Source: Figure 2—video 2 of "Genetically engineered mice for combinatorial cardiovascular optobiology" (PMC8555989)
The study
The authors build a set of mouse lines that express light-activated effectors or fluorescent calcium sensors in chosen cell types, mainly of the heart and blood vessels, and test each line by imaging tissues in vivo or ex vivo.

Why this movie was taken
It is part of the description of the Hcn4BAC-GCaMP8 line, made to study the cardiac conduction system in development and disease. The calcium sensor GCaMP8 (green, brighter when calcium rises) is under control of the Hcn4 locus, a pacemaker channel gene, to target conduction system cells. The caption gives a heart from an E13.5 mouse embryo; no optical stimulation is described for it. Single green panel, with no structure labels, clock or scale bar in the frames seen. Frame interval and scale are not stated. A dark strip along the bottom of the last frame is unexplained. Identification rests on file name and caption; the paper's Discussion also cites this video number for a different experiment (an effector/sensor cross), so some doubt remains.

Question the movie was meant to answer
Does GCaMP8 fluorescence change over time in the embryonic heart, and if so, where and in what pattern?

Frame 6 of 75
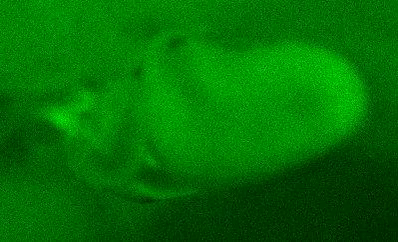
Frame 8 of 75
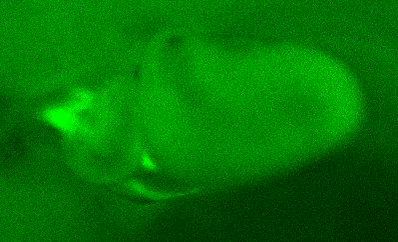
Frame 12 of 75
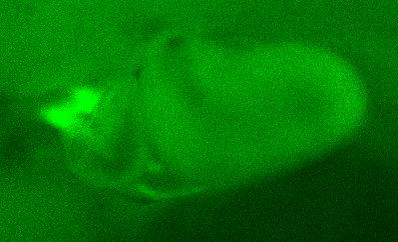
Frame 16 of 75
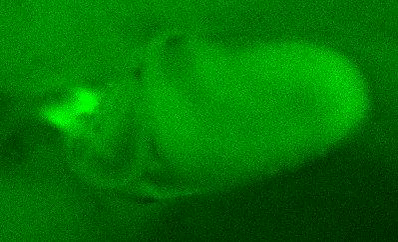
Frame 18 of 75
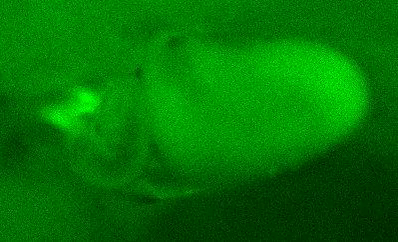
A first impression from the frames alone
Patch and atrium slide apart in phase: the patch runs slightly early and the atrium and ventricle slightly late on each beat. Seen: images 26 frames apart can be compared directly. At frames 6, 32 and 58 the outer lobe is further up its rise each time, while the groove spot is already faintly visible at 6 and absent at 32 and 58. At frames 8, 34 and 60 the patch is equally or more advanced, while the groove spot goes from full to partial to barely visible. The ventricle follows the atrium: risen at 16, only edging up at 42, still at its low at 68. The patch interval therefore seems slightly shorter than 26 frames and the atrial and ventricular interval slightly longer. In beat 1 patch and atrium start together within one image, but in beat 3 the patch is clearly first. Established: delay that grows before a dropped beat is the Wenckebach pattern, and two loosely coupled pacemakers can drift past each other at nearly equal rates (isorhythmic dissociation). Inference: either sinoatrial exit conduction is lengthening, or the atrium has another driver and the patch does not command every beat. The second reading challenges the simple relay in the notes, because near-simultaneous onset in beat 1 leaves little time for conduction from patch to groove. Only three beats and two-frame sampling limit confidence.

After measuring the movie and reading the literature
Embryonic pacemaker patch and atrium drift apart
In one embryonic mouse heart, over the three beats recorded, the presumed pacemaker patch repeats about 4-5% faster than the atrium and ventricle, so the two light up together on the first beat but the patch leads clearly by the third.

The movie shows one E13.5 heart in which a bright inflow patch, labelled sinoatrial nodal tissue in the paper, flashes near-together with the atrium and an atrioventricular groove spot, followed by the ventricle. The paper describes a signal moving from node to ventricle. I asked whether the delay between patch and atrium is fixed.

It is not, over the three beats recorded. Within single images, where frame timing cannot matter, the spot is about 30% up its rise in frame 6 while the patch has risen only 20 grey levels; in frame 58 the patch has risen 45 and the spot not at all. Patch intervals are 12.7-13.0 images; spot and wall intervals 13.5. The lag grows by about 1.4 images from beat 1 to beat 3, whereas spot-to-wall and outer-to-inner patch delays stay put. Six of seven atrial-side regions show the drift; the moving right end of the groove strip does not show it reliably. Atrial movement agrees, and atrium-to-ventricle delay is steady at about 5.2 images. The first reader's observation therefore holds, and the slide is between patch and atrium.

The cause is untested. Nobody mapped voltage or silenced the patch, and no slip, reset or dropped beat is seen. Two clues favour weakly coupled rhythms: in beat 1 the atrium rises with the outer lobe and before the inner lobe, and the fading tails of the previous beat show no pause before the shortest delay, as lengthening exit conduction would need. Against this, clear reversal is seen in none of three beats, the outer lobe leads in two, beat 3 spreads like a relay, no second driver is visible, and a faster patch that fails to capture the atrium needs exit block. I put dissociation at 45%, lengthening exit delay at 30%, and a hidden common site at 20%.

No opened movie shows both tissues, so repetition cannot be tested. The paper does not report or plot it. The nearest opened work, embryonic mouse voltage mapping, finds AV block in many isolated wild-type hearts but no missing atrial beats and no separate pacemaker trace in the passages read. Dissociation and sinoatrial block are known in patients. A stressed preparation would be an ordinary cause. The safe conclusion is narrow: in this heart a fixed-delay relay from the visible patch does not describe the beats shown. A recording of tens of beats at higher speed with contraction blocked would decide between the explanations.

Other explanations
1. Exit delay from patch to atrium lengthening beat by beat (Wenckebach type), about 30%. For: patch leads in 2 of 3 beats; lag increments shrink, 0.87 then 0.55, as in the classical pattern; beat 3 map is a relay. Against: the shortest delay should follow a pause, but the preceding ventricular interval was ordinary at 13.7 images; no dropped beat in 3; spot interval does not shorten beyond error.

2. A common leading site outside view feeding patch and atrium by separate paths with changing delay, about 20%. For: only one face of the heart is seen; no atrial origin is visible in beat 1. Against: order within the patch (outer then inner) is the same in 3 of 3 beats.

3. Artefact, under 5%. Against: same-image comparison, unsaturated pixels, fixed control pairs, non-repeating noise and mechanical timing. Contraction may enhance spot brightness, but that still dates atrial activity. Light bleeding from atrium to patch in beat 1 would make true patch onset later, not earlier.

Any of 1, 2 or dissociation may result from a cool, hypoxic or damaged preparation; embryo conditions are not given in the methods read.

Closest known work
Nearest opened: PMC4182046, voltage mapping of E11.5-E12.5 mouse hearts at 37 C with blebbistatin. Atrial signal starts in the right atrial roof and crosses the right atrium in 3-5 ms; AV block in 17 of 29 wild-type E12.5 hearts, absent atrial signal in 0 of 29. Same: isolated embryonic hearts with conduction disturbance. Differs: no separate pacemaker-tissue signal and no drift between it and the atrium in the passages read. What is left as new: beat-by-beat drift between HCN4-line inflow tissue and atrium in an embryonic mouse heart, 1 heart, 3 beats.
PMC3836769 (opened): adult mouse with silent sinus node and junctional escape; here the patch is active.
PMC10043993 (opened): calcium imaging of embryonic chick pacemaker cells; passages read do not give node-to-atrium timing.
PMC5747520 (opened): zebrafish heart calcium mapping, activation starting in sinus venosus.
PMC11757823 (not opened, search text): sinus-junctional isorhythmic dissociation in a patient; same kind of pattern.
PMC12905712 (not opened, search text): sinoatrial Wenckebach in a patient, with shortening P-P intervals then a pause; no pause here.
Ten searches in open papers only, so absence in print is not established.

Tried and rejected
Fixed-delay relay: rejected by joint fit and crossings with pixel resampling. Uneven sampling: simulated, too small, though absolute lag is biased low. Saturation: unsaturated pixels agree. Loop or splice: none. Parametric ventricular fit: ill-conditioned (rise constant 15 images; second interval 12.88), so level crossings were used. Movement in AV and apex boxes reflects whole-heart shift and was not used for chamber timing. Tail matching that also frees the offset gave 12.0-12.7 for the patch from beat 0 to 1 instead of 13.0; this widens the gap to the ventricle but shows the patch figure is method-dependent. Fig2-video1 as a timing control: dark images during pulses spoil sub-image lags. An eleventh search was refused.

